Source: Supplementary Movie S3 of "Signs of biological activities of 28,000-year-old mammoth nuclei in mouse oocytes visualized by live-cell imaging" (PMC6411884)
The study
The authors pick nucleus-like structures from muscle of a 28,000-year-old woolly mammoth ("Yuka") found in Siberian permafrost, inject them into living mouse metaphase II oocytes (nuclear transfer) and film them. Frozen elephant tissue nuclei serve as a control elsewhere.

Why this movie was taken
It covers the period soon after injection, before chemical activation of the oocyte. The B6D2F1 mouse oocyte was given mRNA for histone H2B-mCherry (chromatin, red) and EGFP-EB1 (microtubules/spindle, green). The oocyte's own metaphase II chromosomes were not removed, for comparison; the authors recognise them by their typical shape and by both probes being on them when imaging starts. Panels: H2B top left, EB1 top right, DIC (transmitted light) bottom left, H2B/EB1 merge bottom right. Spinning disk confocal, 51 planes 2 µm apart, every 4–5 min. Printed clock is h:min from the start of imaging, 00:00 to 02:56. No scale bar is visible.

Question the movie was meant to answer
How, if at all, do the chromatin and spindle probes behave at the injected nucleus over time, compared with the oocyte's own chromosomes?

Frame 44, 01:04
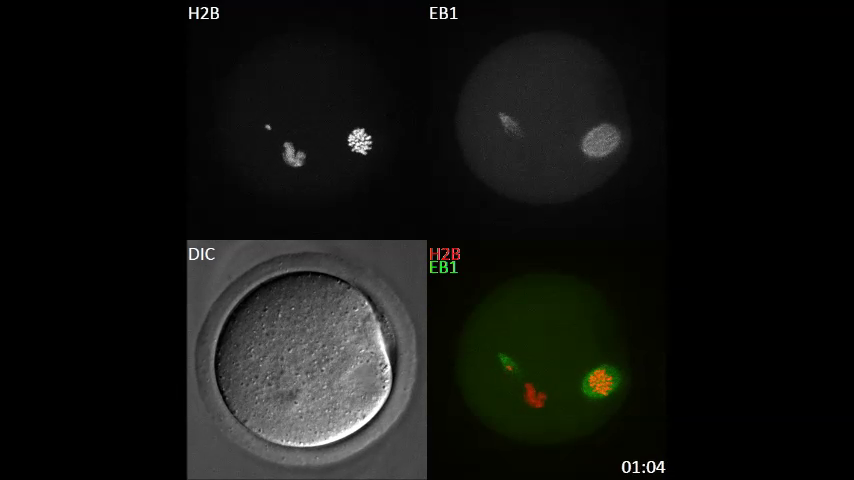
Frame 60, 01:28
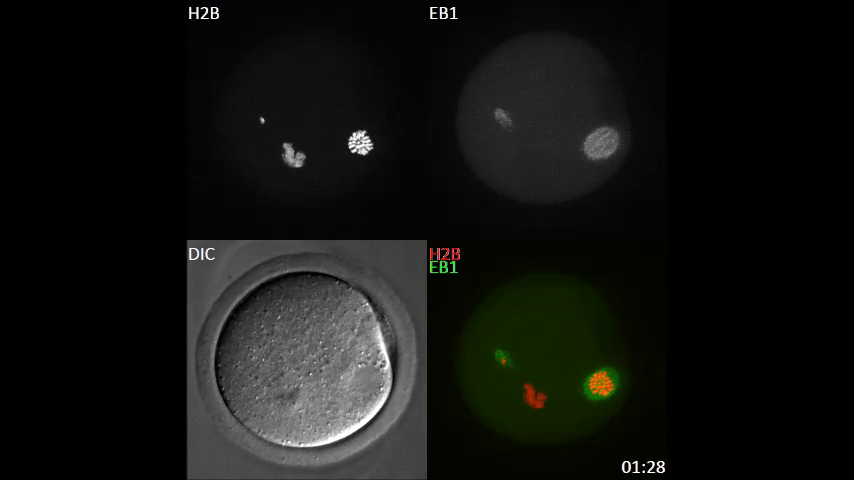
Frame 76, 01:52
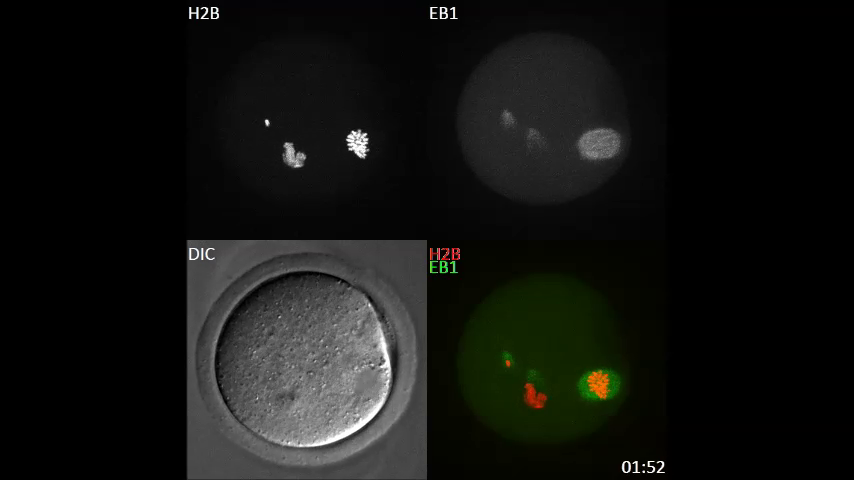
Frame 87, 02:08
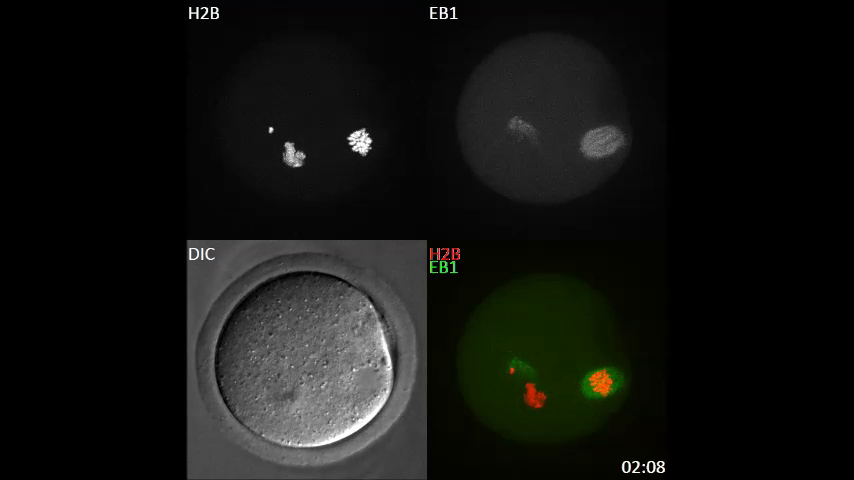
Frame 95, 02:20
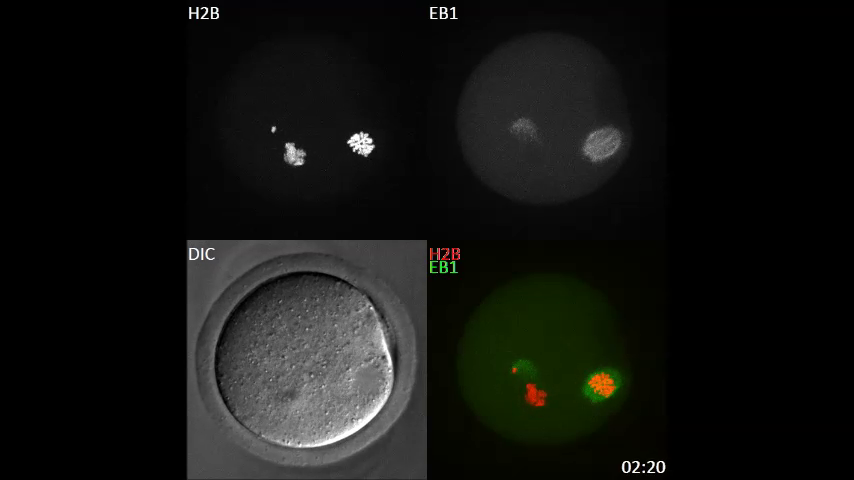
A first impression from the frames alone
A second microtubule array is born near the clump, passes it by and joins the fragment's array. Seen: EB1 appears in the gap between clump and oocyte spindle around 01:32-01:36, arches over the clump by 01:44-01:48, moves on toward the fragment, and the two EB1 areas become one band by 02:04-02:08. The clump does not move with it. Inference: the array is drawn more strongly to the other array, or to the fragment, than to the nearest and largest DNA mass. Its birthplace facing the oocyte's spindle also allows an origin as material shed from that spindle's pole, an alternative the notes do not consider. Crosslinking motors could explain the fusion.

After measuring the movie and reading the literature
A DNA-free microtubule array forms, then joins another
In one mouse egg injected with a mammoth nucleus, a second patch of microtubules with no visible DNA formed beside the injected clump, crept about 10 µm and merged with another patch that carried a small DNA fragment.

What cannot be tested comes first: the movie has no z information, no MTOC marker and no inhibitor, and the main event happens in one egg.

The egg holds its own metaphase II spindle, a clump of mammoth chromatin, and a small DNA piece that left the clump with a first microtubule array. At 01:32 two EB1 spots appear beside the clump. They become a streak, then a fan, which moves about 10 µm in 20 minutes as the distance between the arrays falls from 25 to 11.5 µm. The dark gap between them fills at 02:04-02:08 and stays filled. No discrete DNA spot lies in the new array. The clump and DIC texture stay still. The observation is confirmed.

Two points narrow the interpretation. The array does not simply pass the clump: its trailing side stays near it. And the fragment, which had been moving outward, turned back at 86-92 minutes, no later than the new array became visible and well before any bridge. The merger therefore did not start the turn. The first array was dimming as the second approached, and after 02:24 the fragment left the clump again. The faster return while the arrays closed is compatible with mutual pulling, but that is inference.

Origin from the oocyte spindle is unlikely: the spots lie nearer the clump, no trail precedes them and spindle EB1 does not fall. The first array also began as an isolated spot. A DNA-free array that joins another structure is seen in 2 of 4 injected eggs imaged with EB1 before activation: here and in Movie S1B, where a streak is taken up by the oocyte spindle. Fusion with a fragment's array is 1 of 4. S1B also has foci far from DNA. The simplest account is cytoplasmic acentriolar nucleation, perhaps encouraged by nearby chromatin, followed by clustering.

The paper prints the 01:36 and 02:28 frames in Fig 3g without remarking on the second array; text and supplement discuss only the chromosome piece. The nearest paper I opened describes coalescing cytoplasmic asters in mouse meiosis I. What remains new is a DNA-free array joining a foreign fragment's array at metaphase II, in one egg. A bridging role in delivering that fragment to the egg's spindle in S4 is possible but weakened by the timing test. The original z-stacks, with an MTOC label and motor inhibition, would decide.

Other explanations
1. Nucleation prompted by nearby foreign chromatin: about 50% as a contributor, compatible with the main account. For: both arrays in S3 and the S1B streak begin near the injected nucleus. Against: S1B foci far from DNA.
2. Material shed from the oocyte spindle: about 10%. Against: two spots appear nearer the clump; the strip between them and the spindle stays at 37.3 through 01:32; summed spindle EB1 does not fall (63.3k at 01:32, 74.3k at 01:52). For: a faint fragment could be missed between images.
3. Bulk flow: under 5% (clump and DIC still; one DIC plane).
4. Overlap in projection without contact: about 15%. For: no z data. Against: one continuous band from 02:08 to 02:56, similar at the start of S4.
5. Growth at one end and loss at the other instead of bodily movement: about 35%, may coexist.
6. A separate cause for the turn, such as loss of whatever drove the first array outward: about 50% for the turn alone. For: turn at 86-92 min before contact and dimming of the first array.
7. Display, compression or splicing artefact: under 2%. Development is gradual over many distinct images.

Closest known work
Nearest: PMC5051731 (opened in passages): mouse meiosis I asters nucleated by cytoplasmic MTOCs move and coalesce around chromatin, modelled with a dynein gradient and clustering motors. Same: arrays forming in the cytoplasm, moving and coalescing. Left as new: metaphase II, an egg holding a foreign nucleus, and a DNA-free array joining the array of a foreign DNA fragment (1 egg).
PMC4501430 (opened in passages): MTOCs fragment and merge in mouse oocytes, with dynein-dependent movement of cytoplasmic MTOCs. Differs: meiosis I, marker used.
PMC2664963 (opened in passages): DNA beads or sperm chromatin induce spindles beside the maternal one in MII mouse eggs; says microtubules can form bipolar spindles without chromatin. No array fusion in the passages read.
PMC2746308 (opened in passages): sperm, spermatid and somatic chromatin induce spindles in MII eggs.
PMC9910410 (opened in passages): de novo free asters join spindles in parthenogenetic Drosophila; centrosome-like structures.
PMC11288632 (opened in passages): C. elegans meiotic spindle captures sperm contents; cites loss of adjacent injected sperm DNA in mouse.
PMC10881172 (not opened, abstract opening): RanGTP asters and dynein in Xenopus extract.

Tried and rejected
Merger-caused reversal, kept in my first version as 'turned back as the second array approached': a breakpoint test puts the turn at 86-92 min, so this is withdrawn. Bulk flow (a first attempt in a check failed on a software argument). Spindle shedding. DNA inside the array. My first S1B H2B value in a check (16.6 against 9.8) wrongly included the oocyte spindle; a check with a restricted mask gives background. A transient rise in spindle EB1, 63k to 74k at 01:32-01:52, is weak because the earlier range is 59-71k. Absence in S1A and S1C is weak. S4 images at indices 5-8 are dim or out of focus and were not relied on; the S4 valley also dips to 0.48 at frame 60.

